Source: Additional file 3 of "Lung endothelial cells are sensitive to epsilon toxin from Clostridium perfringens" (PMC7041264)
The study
The authors apply epsilon toxin (Etx), a pore-forming protein from the bacterium Clostridium perfringens, to cultured cells and test whether and how it acts on 1G11, a mouse lung capillary endothelial cell line. They compare it with MDCK, a dog kidney epithelial line already known to respond to the toxin.

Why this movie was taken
It is one of four live recordings (MDCK or 1G11 cells, each with active Etx or with its inactive precursor pEtx as negative control). This one is 1G11 with active Etx, 50 nM at 37 °C (label in frame: "1G11 Etx"). Grey is differential interference contrast, showing cell shape. Red is propidium iodide, added to the medium 5 min before the toxin; it is used as a marker of dead cells, whose nuclei it stains. Single panel, confocal microscope, one frame about every 77 to 78 s for about 2 h; printed clock in h:min:s. The exact moment of toxin addition relative to the first frame is not stated. Scale bar 20 µm.

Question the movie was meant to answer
Do 1G11 cells change in shape or in propidium iodide staining during exposure to Etx, and if so, when and in how many cells?

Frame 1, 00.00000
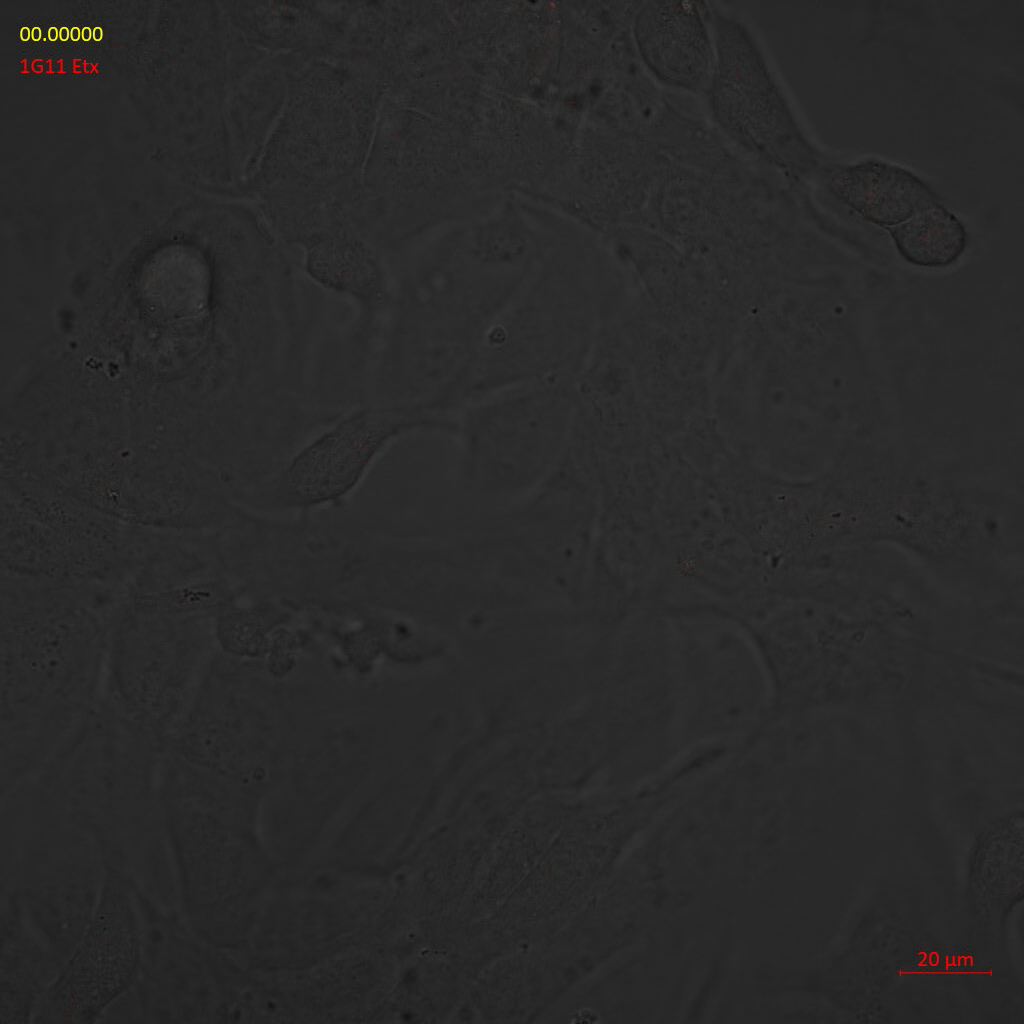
These endothelial cells, from mouse lung capillaries, normally spread into a thin sheet lining a vessel, and each cell's intact plasma membrane keeps potassium high and sodium and calcium low inside. Etx threatens that barrier. In other sensitive cells, the activated toxin binds the membrane, probably through the protein MAL, and assembles into heptameric pores. Ions and then water shift across the membrane, and the cell can swell, bleb and die. Propidium iodide tests the same barrier: intact cells exclude it, but once it gets in it binds nucleic acid and fluoresces, so a stained nucleus reports a badly permeabilised cell.

At this first time point the barrier appears to be holding. Most cells lie flat and well attached, with thin, overlapping margins and some spindle-shaped bodies drawn into long processes, and no nucleus is filled with propidium iodide. The sparse specks, visible mainly after brightening, do not outline nuclei and are probably background or weak autofluorescence. The culture is not uniform: two compact cells are pressed together, perhaps recent daughters, one cell carries a large smooth dome, and an irregular clump may be remains of a cell. Because these are present at the outset, and the time of toxin addition is unknown, they cannot be assigned to Etx.

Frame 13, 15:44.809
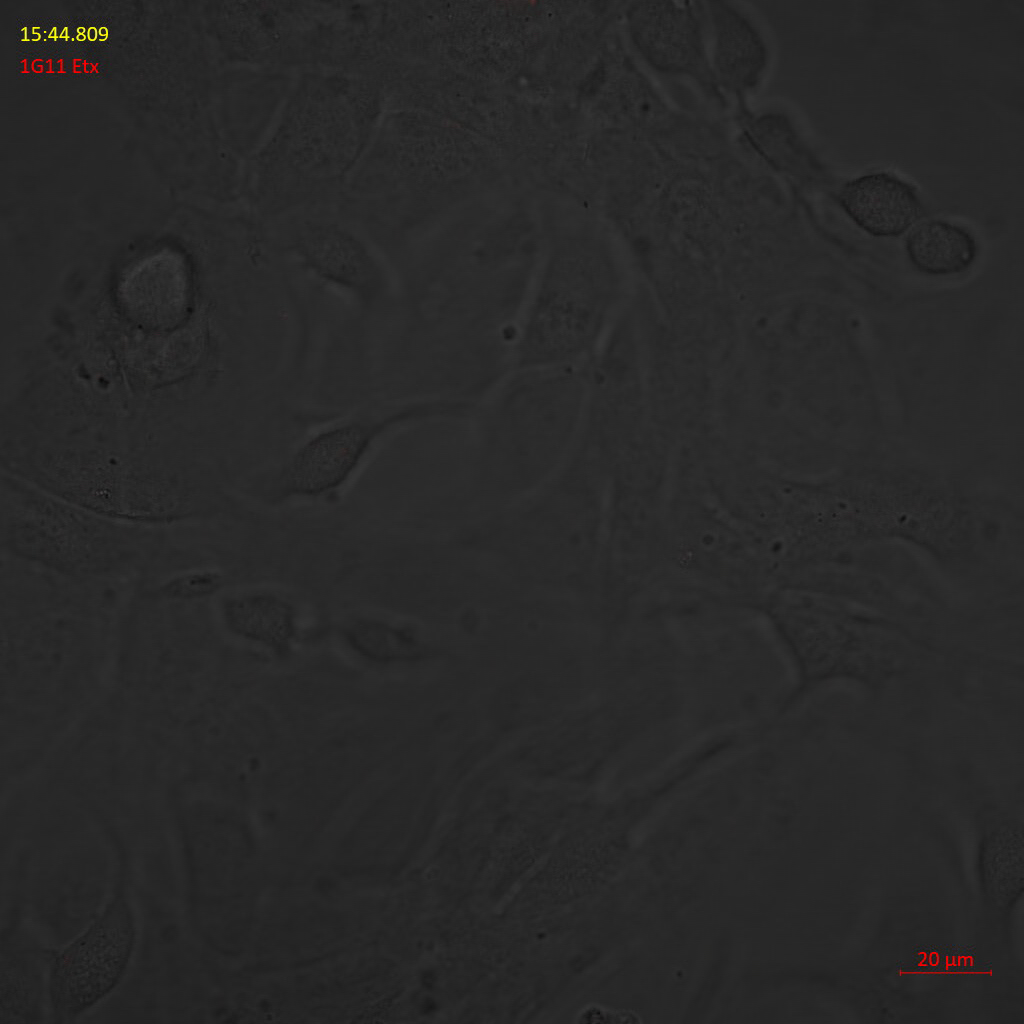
The endothelial cells are still keeping propidium iodide out and remodelling their shape, so there is no sign yet of large-scale membrane failure. The irregular clump I suggested might be cell remains now looks alive: its small blebs disappear over roughly the first 13 min, leaving two smooth, granular bodies with a gap between them. These are probably daughters finishing division, when cortical actomyosin often drives temporary blebbing; toxin blebs would more likely grow or persist.

The compact pair also draws apart into two rounded cells joined at a narrow contact. The long body behind them narrows at its middle and separates into two bodies joined by a thin bridge by about 10 min, so it was probably two overlapping cells drawing back from each other. A few flat cells show sharper, concave margins, which suggests actomyosin pulling their edges in, though a small focus shift could contribute. Ordinary division and motility, or early toxin stress, could explain this contraction. The domed cell keeps its dome, and the faint specks still do not fill any nucleus.

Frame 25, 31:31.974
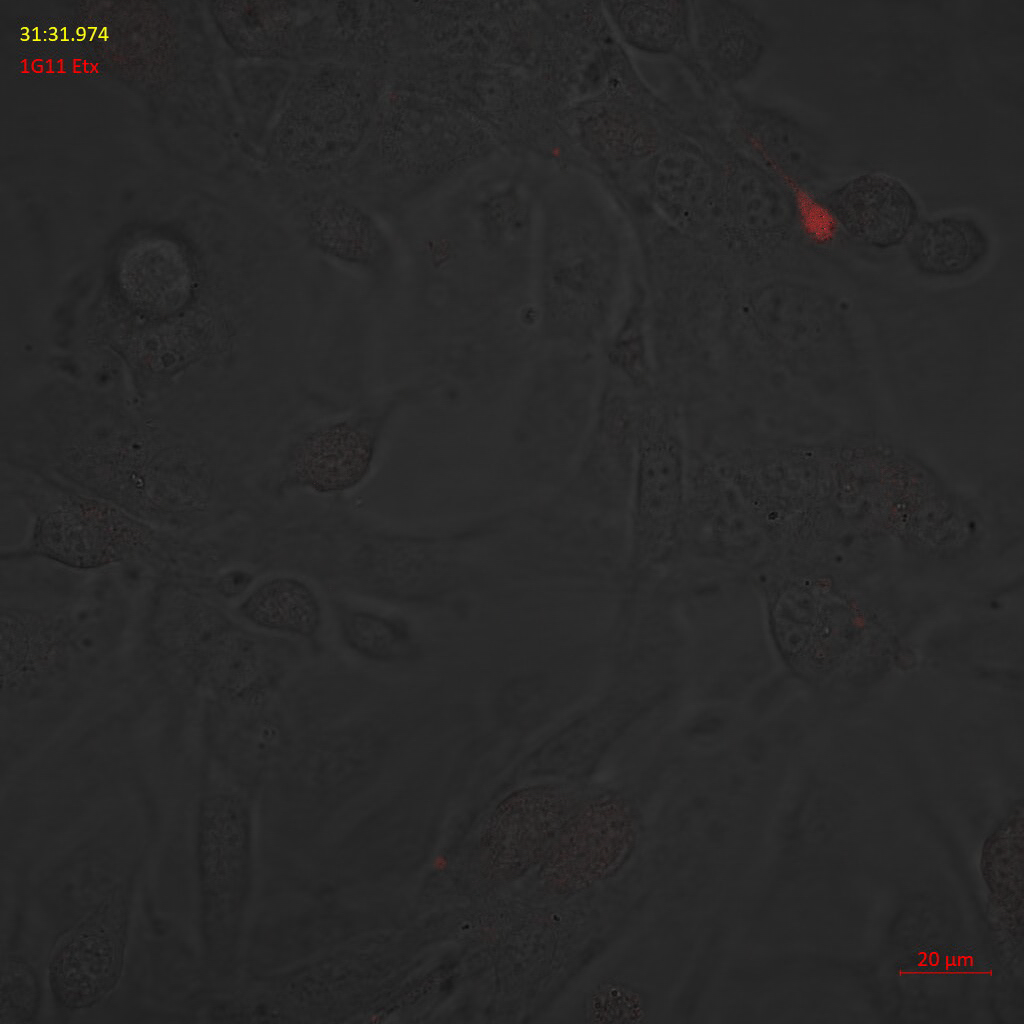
The endothelial membrane barrier is now starting to leak, cell by cell rather than across the whole sheet. From about 18-20 min, propidium iodide builds up slowly and faintly in a growing minority of cells. In the paired oval bodies that have become rounder and more sharply outlined, it spreads over the whole cell body without picking out a nucleus, so most of it is probably on cytoplasmic RNA. In the granular cell it stays mostly punctate, which could instead be endocytosed dye. One structure beside the compact pair behaves differently, going from undetectable at 26 min to intensely stained by 29 min, then changing from two swellings on a thread to a teardrop. It shows no nuclear outline, so it is probably a thin cell process that beads and swells as its own membrane fails.

Shape changes accompany this. The spindle cell shortens its long process and rounds up, and a concave-edged cell becomes convex, consistent with lost adhesion or osmotic swelling. A dense band about 10 µm long crosses one thin cell at about 18-24 min and then loosens without splitting; it could be a metaphase plate or merely organelles gathered together. Many nuclei and nucleoli look clearer, though focus drift may contribute. Together with the dye entry, this makes Etx pores a likelier cause than ordinary motility, but most cells still exclude dye strongly.

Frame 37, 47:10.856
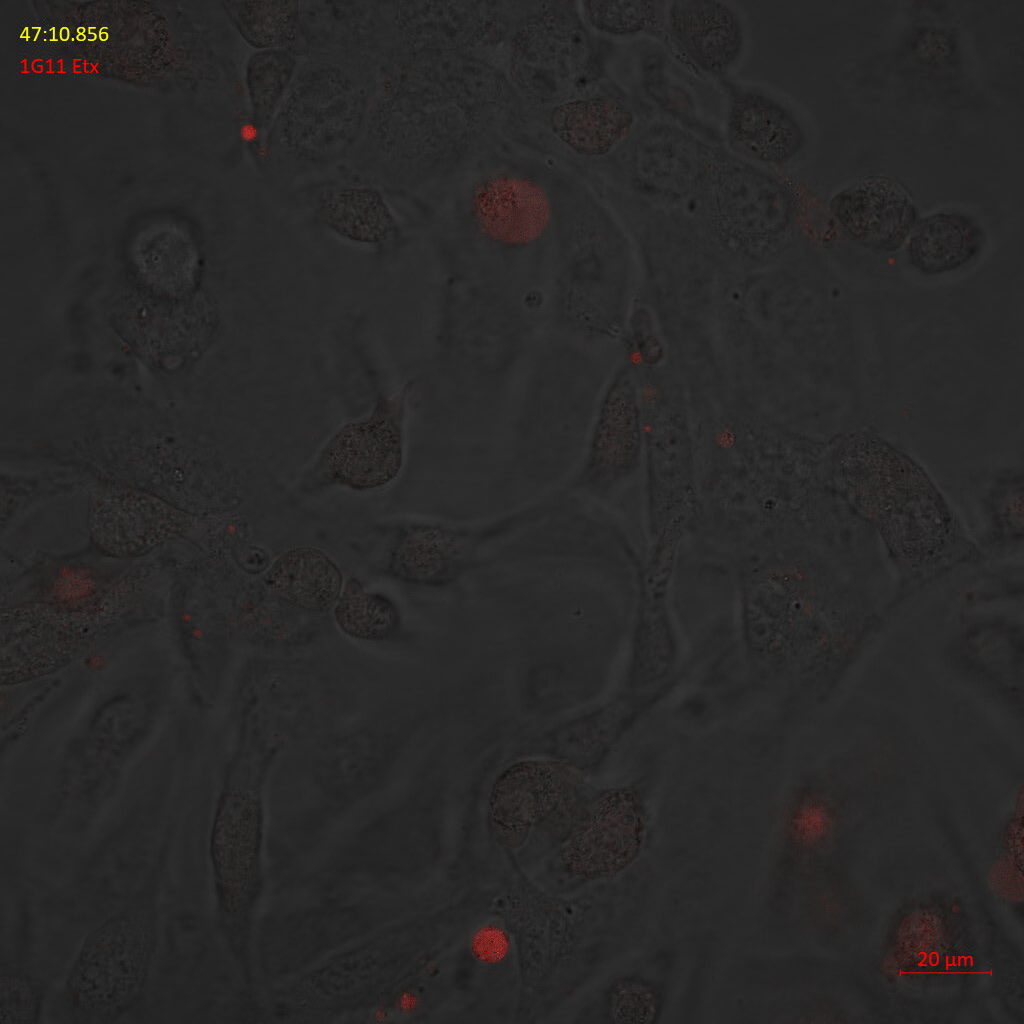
Individual endothelial cells are now losing membrane integrity abruptly, while fainter dye entry spreads more slowly. The clearest case is a small granular body in the open area: undyed at 34 min, it puts out a stained swelling by 37 min and is intensely stained and lobed by 39 min. Its blebs then merge, so that by 43 min a granular body carries one smooth balloon, about 16 µm across in all. This fits lytic ballooning, with water entering through Etx pores or a later rupture. No nucleus stands out inside it, so the dye is probably on RNA in swollen cytoplasm. Both it and the earlier teardrop lose most of their signal by 47 min while other bodies brighten, so leakage of their contents is likelier than general bleaching.

More strongly stained bodies appear, several between 44 and 47 min. The smallest are probably fragments, so they should not be counted as cells. Other cells contract into compact bodies on thin processes, and the oval pair pulls apart, suggesting weakened adhesion. Faint dye has levelled off in that pair but is appearing in other cells, and the area it covers has nearly doubled since 31 min. A cell can evidently leak slightly for some 20 min without collapsing.

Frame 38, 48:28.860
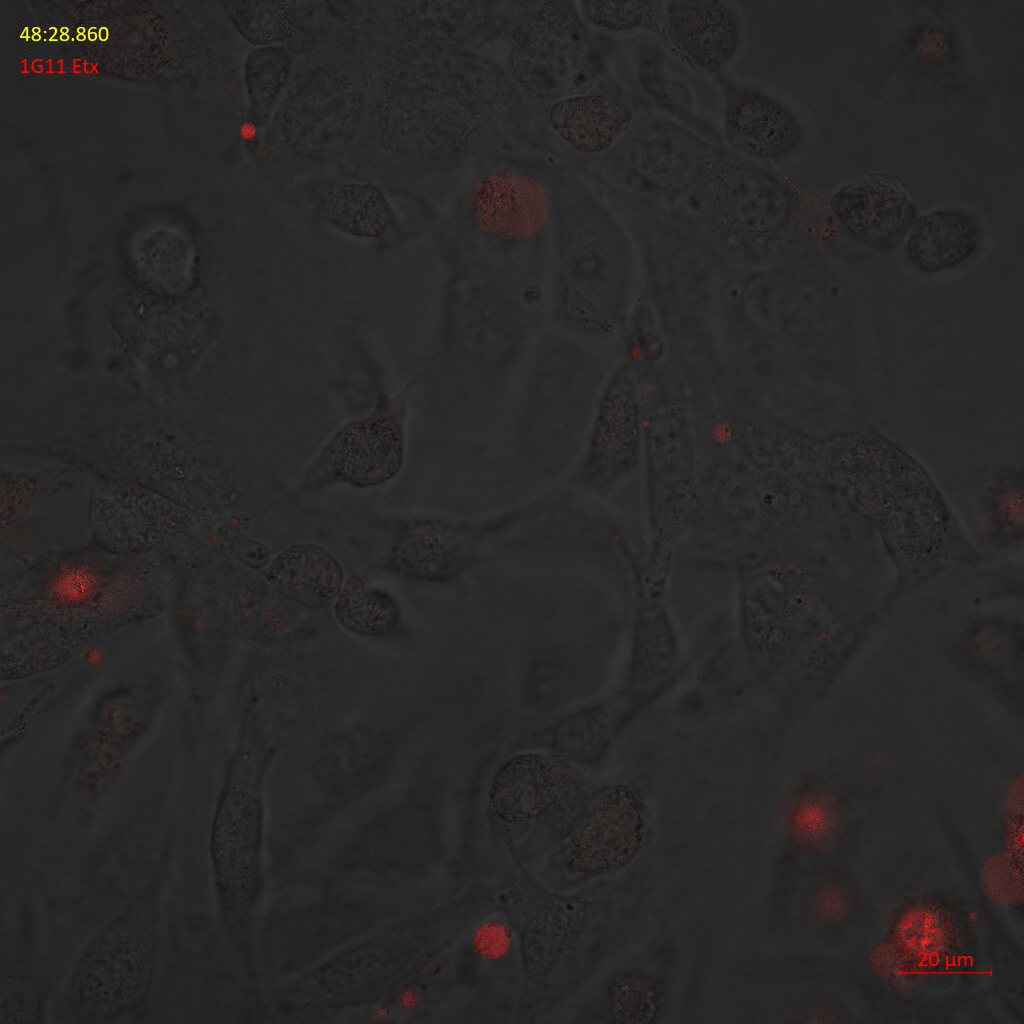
Membrane failure is spreading to more endothelial cells, and in several of them dye entry accelerates within this single 78 s step. The granular cell by the scale bar goes from moderately to intensely stained and gains a paler, rounded bleb. Its neighbour at the field edge keeps smooth, dyed swellings around a brighter granular core. Probably water is lifting membrane off the cell body while dye binds densely to nuclear DNA and more thinly to RNA in the blebs, the same arrangement of granular body and balloon as in the large swollen body.

An elongated cell and a tapered one near the opposite margin, both unstained before, now carry the first diffuse dye, and a rounded cell between them, already faintly stained, roughly triples its signal. Others at the margins brighten too, though the blurred ones could partly reflect focus. The large swollen body does not brighten, which argues against a general intensity shift. The domed cell, oval pair and most flat cells hardly change, so susceptibility still varies widely.

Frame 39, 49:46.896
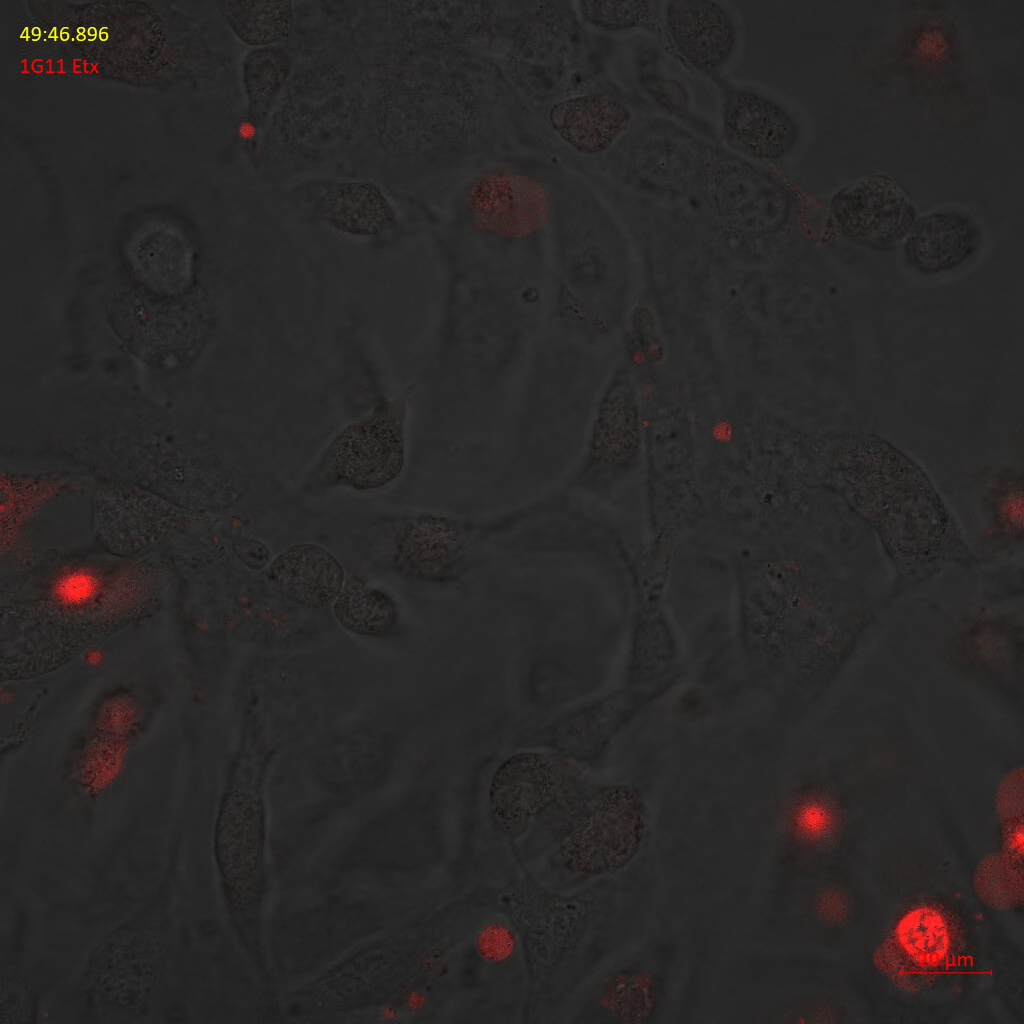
Already leaky endothelial cells are moving from slow dye entry to gross permeability, and propidium iodide is now reaching nuclear DNA. In the granular cell by the scale bar, patchy staining has become an intense, sharply bounded body about 11 µm across, most likely the nucleus, while its bleb stays paler. The dark patches inside may be nucleoli or gaps in chromatin, although signal saturation could exaggerate them. The rounded cell near the opposite margin makes the same jump, from patchy dye to a compact, intensely stained body.

The elongated cell beside it is at an earlier stage, rising from barely detectable dye to moderate staining of both its lobes. A cell at that same edge stains through its body and tapered process without obvious ballooning, so dye entry need not wait for a large bleb. These jumps fit Etx pores accumulating until ion balance fails, or a later membrane rupture.

A blurred body near the scale bar also brightens steeply, though focus could contribute there. The balloon-bearing body does not brighten, and the domed cell, compact pair and most flat cells still largely exclude dye.

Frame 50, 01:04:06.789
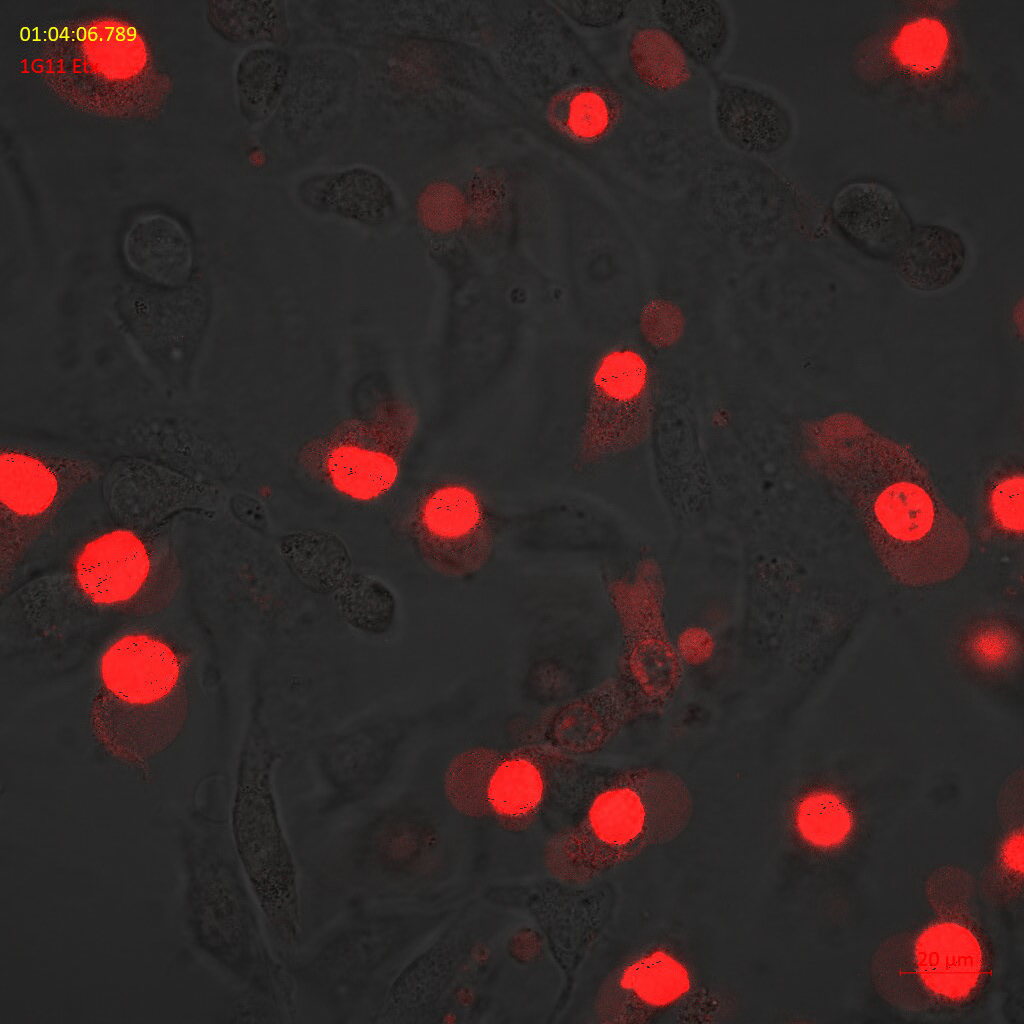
Membrane failure has become widespread: about 17 endothelial nuclei are now intensely stained, against a handful at 49 min, and none that filled visibly clears again. Each cell fails fast but on its own schedule. The contracted spindle cell, still almost unstained at 51 min, takes up faint dye by 52.4 min, has a speckled nucleus and smooth blebs by 53.7 min, and a solid nucleus by 55 min. The two oval cells follow nearly together between about 54 and 57 min. The speckles are probably dense chromatin, as in mouse chromocentres.

Broad, spread cells now fail too: one fills its nucleus and raises large blebs after 59 min, while two joined spindle cells show dye mostly in cytoplasm and nucleoli, probably an early stage. Swelling with whole, unfragmented nuclei favours pore-driven necrosis over classical apoptosis. Stained nuclei widen after filling, in one case from about 9 µm at 54 min to 15 µm at 64 min, although saturation exaggerates the earliest growth.

The earlier balloon-bearing body has faded without a bright nucleus, but at 63-64 min it puts out a second, freshly stained balloon. It is therefore not an empty remnant: some membrane must have stayed tight enough to be inflated. The domed cell and several others still exclude dye.

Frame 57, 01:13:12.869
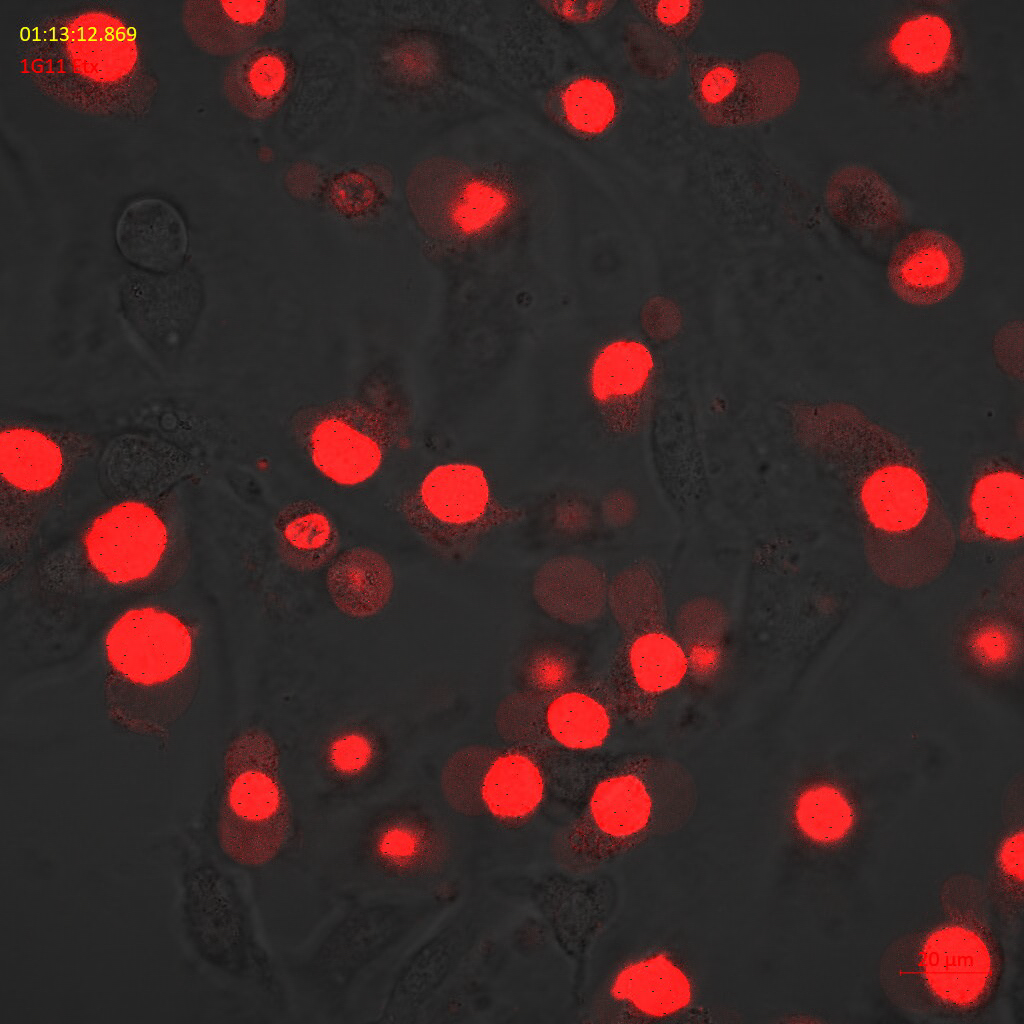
Lysis continues cell by cell, taking intensely stained endothelial nuclei from about 17 to nearly 30, and the joined spindle cells confirm that faint cytoplasmic and nucleolar staining was an early stage. Their nuclei gain bright rims and internal patches by 65-67 min, then fill, while a separate balloon about 16 µm wide appears beside them by 68 min.

The long spindle cell near the lower margin repeats the sequence: faint dye by 66.7 min, a stained nuclear rim and threads at 68, and a solid nucleus by 72, as its body shortens and bulges on both sides of the nucleus. Probably dye reaches dense peripheral chromatin first, while ion and water influx lifts the membrane off a failing cortex.

The body that ballooned at 37 min now acquires an intensely stained core: its second balloon grows to about 68 min, and a solid, nucleus-sized body fills beside it by 71 min. Either this cell's nucleus stained half an hour after its first bleb failed, or a second cell beneath it has lysed; the frames cannot separate these.

In two touching pairs, one nucleus brightens strongly while its partner's stain stays mostly diffuse, so contact does not enforce synchrony. What I called a dome now looks like a rounded cell joined to a second, contracting cell, and both exclude dye.

